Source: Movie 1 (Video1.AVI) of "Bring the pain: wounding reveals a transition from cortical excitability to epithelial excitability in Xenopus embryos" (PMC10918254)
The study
The authors image the cell cortex (the plasma membrane and the cytoplasm just beneath it) of living Xenopus laevis embryos at several stages, wound cells with a laser, and follow F-actin and, in other movies, calcium.

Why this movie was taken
It is the baseline view of the cortex that goes with Figure 1; no wounding is described for it. Embryos were injected with mRNA at the one-cell stage, gently compressed under a coverslip and filmed by confocal microscopy at room temperature. Single grey channel: brighter means more F-actin, reported by a fluorescent UtrCH probe (eGFP or mCherry; which one is not stated for this movie). One panel, no printed clock or scale bar. The supplement gives the movie width as 600 µm. Exact stage and frame interval are not stated.

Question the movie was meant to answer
How is F-actin arranged in the cortex of an early embryo, and how, if at all, does it change over time?

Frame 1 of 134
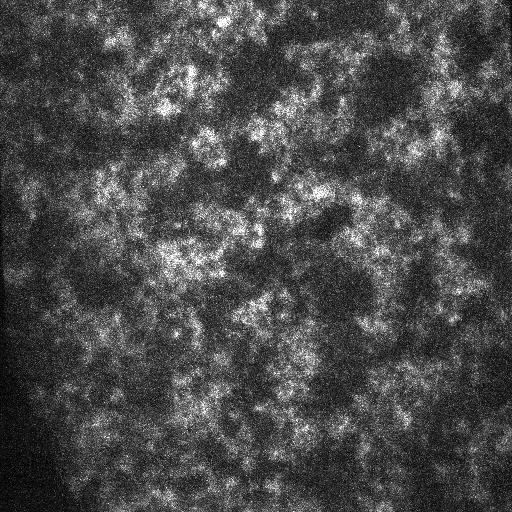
The cortex of an early frog embryo is a thin layer of actin filaments, myosin-2 and membrane-bound regulators beneath the plasma membrane. It gives a very large cell its surface tension, and builds cleavage furrows and repairs wounds by locally assembling actin and recruiting myosin. UtrCH, the actin-binding region of utrophin, labels filaments but not free subunits, so local signal reports how much F-actin is there. This movie leaves the cortex unwounded and asks whether its resting actin is a steady mesh or is continually rebuilt.

At this moment F-actin is unevenly distributed: irregular, partly connected patches, mostly tens of micrometres across if the stated field width is right, separate actin-poor areas of similar size. No cell borders or furrow can be made out, so we are probably looking at the face of one large blastomere, which would make the pattern a subdivision within a single cortex rather than a mosaic of cells. The darkness at the lower left margin probably marks where the curved embryo leaves the focal plane.

In other work on Xenopus and starfish oocytes and embryos, Rho promotes actin assembly and F-actin feeds back to inhibit Rho, producing travelling waves (PMC4905281). These patches could be a snapshot of such waves, or stable clumps of actin; one frame cannot distinguish them.

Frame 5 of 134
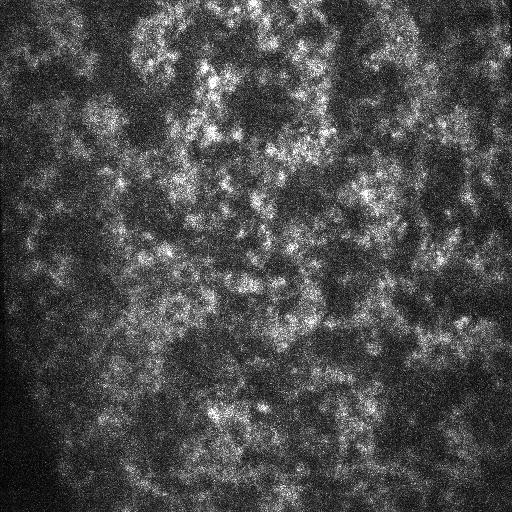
The cortex is continually rebuilding its F-actin, which weakens the idea of fixed clumps. Within four frame intervals the large patches have been redrawn: in the upper centre, an actin-poor area expands into cortex that had held F-actin, leaving a partial ring of F-actin around it. The bright arc near the middle thins and breaks up, while F-actin builds up beside it. These changes are gradual from frame to frame. Because some regions gain F-actin while their neighbours lose it, bleaching or a uniform focus change cannot explain them.

Small bright spots all shift slowly the same way, toward the interior of the field and away from the embryo's margin, so the whole cortex is sliding a little under the coverslip, by about 1 µm per frame on the stated scale. That slide is small beside the larger patches, and the patches change shape while the spots keep theirs, so sliding alone does not explain the redrawing. Local assembly on one side and disassembly on the other probably shifts the patches, as expected if Rho activity triggers assembly and the new F-actin then shuts Rho off. Local contractile flow of existing filaments could contribute. Directed travelling waves are not yet proven, and without the frame interval I cannot give a speed.

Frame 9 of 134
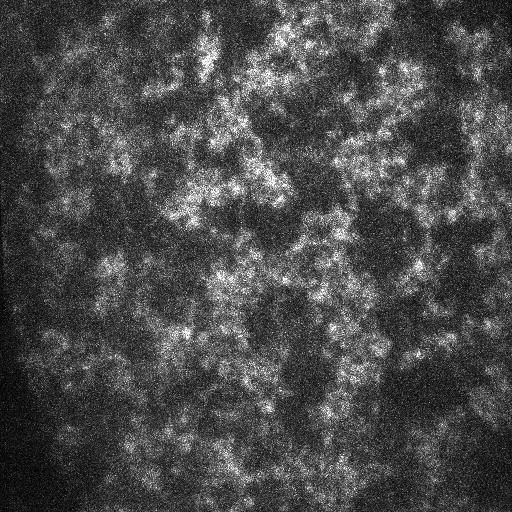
The cortex has now largely exchanged its F-actin-rich and F-actin-poor ground: much of what held F-actin at the start is sparse, and much of what was sparse now holds F-actin. The exchange covers the whole visible cortex, so local assembly and loss are a general behaviour and not the habit of a few patches. In the upper centre it has a clear local direction. The actin-poor area opened earlier shifts sideways, as F-actin advances step by step into one edge while the F-actin along the opposite edge fades. The F-actin bridge below it thins progressively until this area nearly joins its neighbour. Close by, separate bright spots become a continuous band, and a new curved patch builds across the adjoining gap.

A small bright spot in the dissolving bridge moves only slightly for several frames before fading, and the slow slide of the cortex is much smaller than the patches, so bulk flow is unlikely to be the main cause there. Gain at one edge and loss at the other fits a moving zone of assembly followed by disassembly, probably Rho-driven, though Rho is not imaged. Whether F-actin will come back to the ground it has left is not yet shown.

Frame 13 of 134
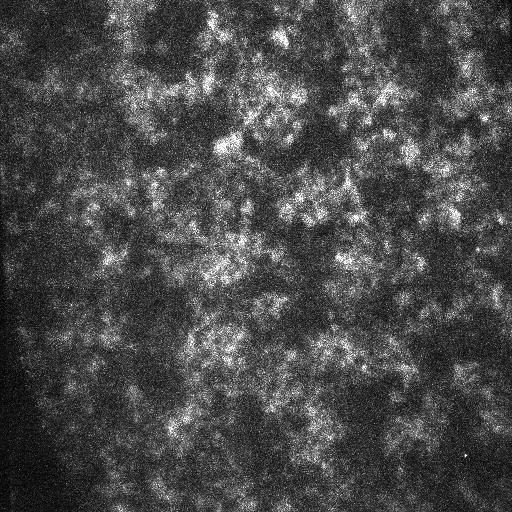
The cortex now puts F-actin back into places that recently lacked it, so the actin-poor areas are temporary states of the cortex. In the upper centre, F-actin spreads from one side into the open area, and a new patch fills part of the gap below it. Between these two, the diagonal F-actin band narrows frame by frame to a thin strip and then almost disappears. The large actin-poor area at lower right is also being filled. Across the field, the layout is close to the reverse of the one eight frames ago, just as the layout four frames ago reversed the first frame. Sites therefore change state over a similar interval even though they are not all in the same state at once.

Fading is uneven: compact bright clumps persist as the F-actin around them thins. They may be densely crosslinked actin that disassembles late, or filaments drawn together by myosin; this label cannot separate the two. Loss followed by refilling, on one timescale everywhere, supports an excitable or oscillating, probably Rho-driven, assembly cycle. A full cycle has not yet been seen.

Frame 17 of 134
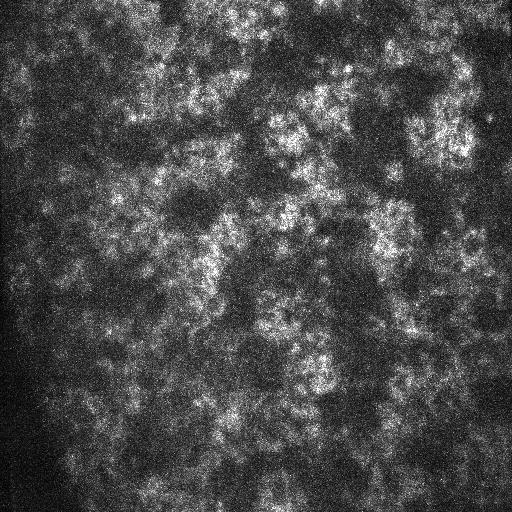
The cortex completes its first full cycle here: its layout reverses that of eight frames ago and again resembles the layout of the opening frame. F-actin has therefore gone from many sites and come back to them in about 16 frames. In the upper centre, F-actin from patches on both sides gradually fills the actin-poor gap, until they form a nearly continuous chain across it. Just to the right, F-actin fades into a broad actin-poor corridor. Below this corridor, a patch extends step by step toward its upper right while its trailing side thins, again like a moving zone of assembly.

Left of centre, a rounded actin-poor area opens within moderately labelled cortex. The compact clump above it dims and gives way to a broader, looser patch, so even dense clumps are temporary.

The cortex is still sliding slowly the same way, carrying its small spots along, but a steady one-way slide cannot empty sites and then refill them. Local turnover, probably Rho-driven assembly followed by F-actin-dependent inhibition, fits better. One upper-central patch shrinks into a tighter cluster, so myosin contraction may also contribute. The directions differ between neighbouring patches, with no single coherent wavefront.

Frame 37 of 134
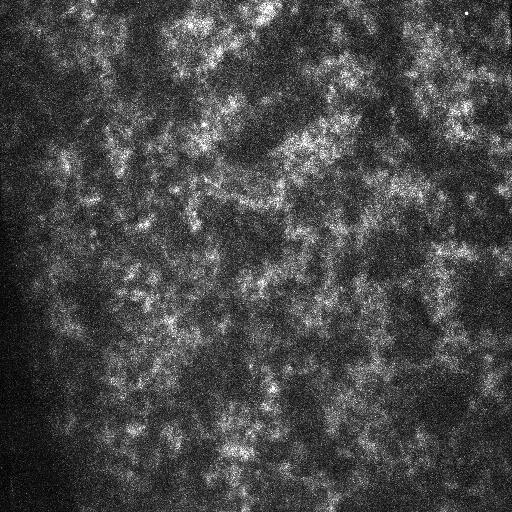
The cortex now shows a repeating cycle: F-actin comes back to the same ground about every 15 to 16 frames. In the upper-central cortex, one site is richest in F-actin near frames 6, 21 and 36, and emptiest about halfway between. Toward the upper right, a dense patch disappears, leaves actin-poor cortex for several frames, then reforms in nearly the same place. Elsewhere in the upper centre, F-actin also gives way to a broad actin-poor area bordered by F-actin, which later fills and now carries a diagonal band. Different sites keep almost the same interval but reach their peaks at different moments, so the field as a whole never brightens or dims together.

The overall state is little changed: patches and gaps remain similar in size, and no furrow or lasting F-actin build-up appears. The resting cortex thus holds its overall F-actin roughly steady while turning it over locally. Such regular return favours a self-sustaining cycle, probably Rho-driven assembly, F-actin-dependent inhibition, then recovery as filaments disassemble. Contractile flow could still reshape patches, including the narrow curved strip now below the diagonal band, but would not by itself give so regular a timing.

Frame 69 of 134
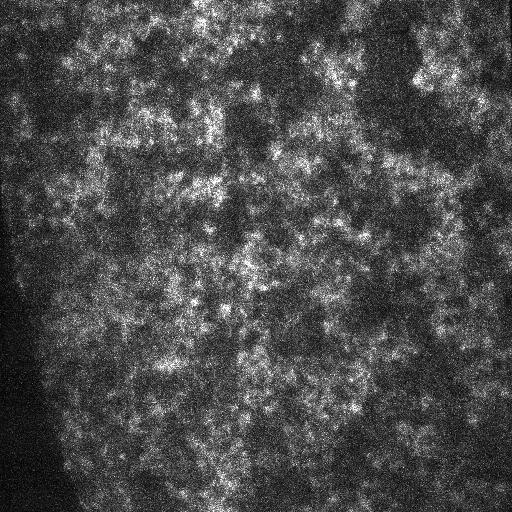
The cortex is still cycling its F-actin, and the upper-central site goes through two more rounds of loss and return. The diagonal band there breaks up and is replaced by actin-poor cortex, F-actin is back near frame 53, is lost again, and has returned by frame 69. The returns are 16 frames apart, as before, so this is a steady local rhythm. The cortex also partly remembers its layout: the pattern now still resembles that of two cycles ago, although many patches have changed outline. Sites therefore tend to keep their own timing from one cycle to the next, with gradual rearrangement.

The actin-poor area also travels: around frames 41 to 49 it moves toward the embryo's left margin as F-actin fades ahead of it and builds behind it, then shrinks. This is what a moving zone of Rho-driven assembly and later inhibition would probably produce, though Rho and myosin remain unseen.

Overall, patches and gaps coexist as before, without a furrow or lasting build-up. The lower left margin is now sharp, with labelled cortex reaching it; slight flattening or refocusing could explain this, so the extra F-actin there need not be new assembly.

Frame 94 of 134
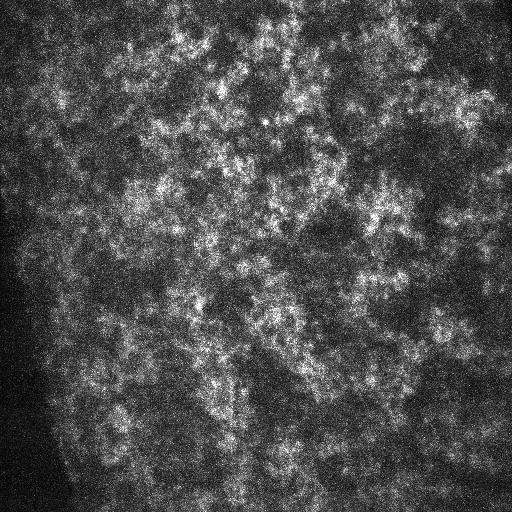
The cortex keeps running its local assembly and loss cycles, and half of one can be followed here almost step by step. In the upper centre, moderately dense F-actin gives way to a rounded actin-poor area crossed at its upper edge by a thin F-actin arch. The arch breaks up, and about six frames after the gap was clearest F-actin occupies much of that ground again. This site is fullest near frame 81, emptiest near 88 and still filling now, so its fall and its rise each take about half of the usual 15 to 16 frame cycle.

Neighbouring sites share this cycle length but not its timing: as the gap fills, a dense patch above it disappears within about four frames. An elongated F-actin clump nearby lasts only about seven frames, which myosin-driven gathering or a local assembly burst could explain.

The former actin-poor corridor at upper right now carries F-actin, while new gaps lie elsewhere. With no furrow or sustained build-up, the resting state is intact. Because every region keeps a similar rhythm while remaining offset from its neighbours, a local oscillating circuit, probably Rho and F-actin, explains the pattern better than random bursts of assembly. That circuit is untested here.

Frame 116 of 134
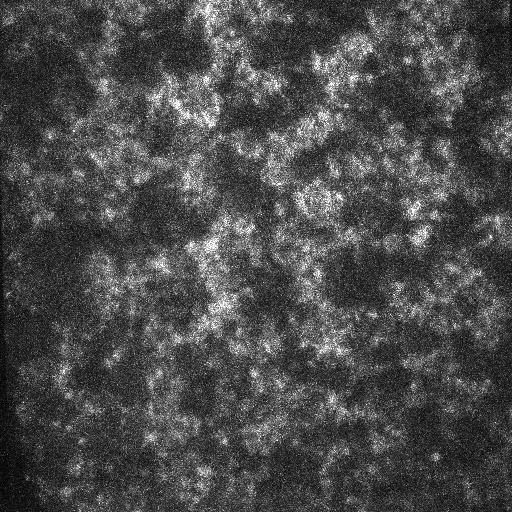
The cortex is still clearing and rebuilding F-actin, and neighbouring regions remain out of step. In the upper centre, F-actin gathers into a dense patch near frame 104, loosens over a few frames and gives way to actin-poor cortex by about frame 111. F-actin is now building on roughly that ground again, beside a diagonal band. Just below, a broad actin-poor corridor, emptiest near frame 107, now holds a rounded patch. This patch fills from its edge inward over about four frames, as if a ring of assembly were closing on its centre. These half-cycles of seven to nine frames match the 15 to 16 frame rhythm seen before, probably set by Rho-driven assembly, delayed inhibition and recovery.

A compact spot beside the first patch barely moves while that patch forms and dissolves, so local turnover explains this better than drift. Later, the embryo's lower left margin recedes outward, so a shift or flattening makes matching exact sites less certain.

No furrow or lasting build-up appears, so the resting state persists.

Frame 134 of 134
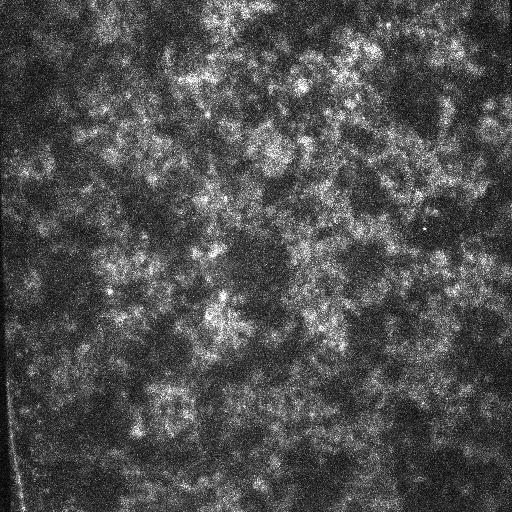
The resting cortex is still cycling its F-actin at the end of the movie, with no sign of settling into a fixed mesh. In the upper centre, the rounded patch is lost within about three to four frames, its centre emptying before its rim, as the middle had been the last to fill but is the first to clear. The diagonal band above it breaks up and gives way to a rounded actin-poor area partly ringed by F-actin, emptiest near frame 126. F-actin then refills much of this ground and a dense patch stands there by the end, about one cycle after the band was clear. Two later gaps fill in three to six frames, which is part of the rising half of the same cycle.

A thin, continuous F-actin line appears at the lower left margin near frame 120 and persists while the patches change. It is probably cortex seen edge-on after a shift or flattening, though a cell border is possible.

Overall, local turnover persists without a lasting build-up, and its period is still about 15 to 16 frames. This fits Rho-driven assembly with delayed inhibition, but neither Rho nor myosin is seen. The rhythm is shared across the cortex without a shared phase, so no single cortex-wide wave is established.

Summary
The unwounded cortex constantly rebuilds its F-actin on a regular local cycle. F-actin-rich patches alternate with F-actin-poor areas; they are mostly tens of micrometres across on the stated field width. That width is uncertain, because a similar texture in the study's wounding movie is about ten times finer on its own stated scale. After about 8 frames the rich and poor ground has largely swapped, and after 15 to 16 frames much of the first layout returns. Nearly every site repeats within 14 to 17 frames, from the start of the movie to the end. Near the middle of the kymograph line, F-actin peaks near frames 6, 21, 36, 51, 67, 83, 97, 114 and 128. Sites share this period but not its phase, so total F-actin stays steady. The layout is slowly forgotten: each return is less exact than the one before. The cortex also slides slowly beneath the view, but far too little to cause these changes. In other work on frog and starfish, Rho promotes F-actin assembly, F-actin then inhibits Rho, and the cortex recovers (PMC4905281). That cycle probably runs here, but Rho and myosin are not seen. No furrow or lasting build-up appears.

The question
F-actin in this cortex forms irregular, partly connected patches separated by F-actin-poor areas, and the arrangement changes throughout. Frame 9 is nearly the reverse of frame 1, frame 17 again resembles frame 1, and frames 37 and 69 still partly match. By frames 94 to 134 the first layout is no longer recognisable, though the texture is the same. The movie therefore answers clearly that resting cortical F-actin is dynamic and periodic. The authors list it as showing F-actin waves. It supports local travel: gain and loss pass across the ground more consistently than sites with unrelated timing would produce. But there is no single cortex-wide front, and part of the apparent travel may be neighbouring sites cycling out of step. It cannot give the period in seconds, identify the driver, or show whether the pattern depends on embryonic stage.

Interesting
1. The pattern looks disordered in space yet is regular in time. In frog oocytes and models with excess Ect2 and RGA-3/4, such patterns are organised around phase defects, points about which the cycle winds once, which are also the cores of spiral waves (PMC9206115). This cortex also contains such points throughout, and some last several cycles, but noisy patterns contain them too, so their role is a guess. Longer imaging with a Rho probe, following these points, would test it.

2. The same ground changes behaviour from cycle to cycle. Along the sampled line, F-actin closes in from both ends and the middle peaks last in the cycles near frames 21, 51 and 67. The middle rises nearly together near 36, 83 and 97, and F-actin sweeps one way near 114 and 128. The converging cycles could be waves that meet and extinguish each other, as seen in frog egg extract on artificial membranes, which also shows oscillations without travel (PMC12324453). The change is fairly clear, although the line stays fixed while the cortex slides slowly beneath it. Its cause is a guess: excitability or coupling may vary, perhaps with the cell cycle. Imaging with a Rho probe and a cell-cycle marker would test it.

3. Compact F-actin spots stay in place while surrounding F-actin disappears (for example, frames 11 to 15 and 99 to 107). Most are lost within one cycle. They may be densely crosslinked or gathered by myosin. Their brief persistence is fairly sure, their nature unknown. Myosin co-imaging, inhibition and photobleaching could separate these options.

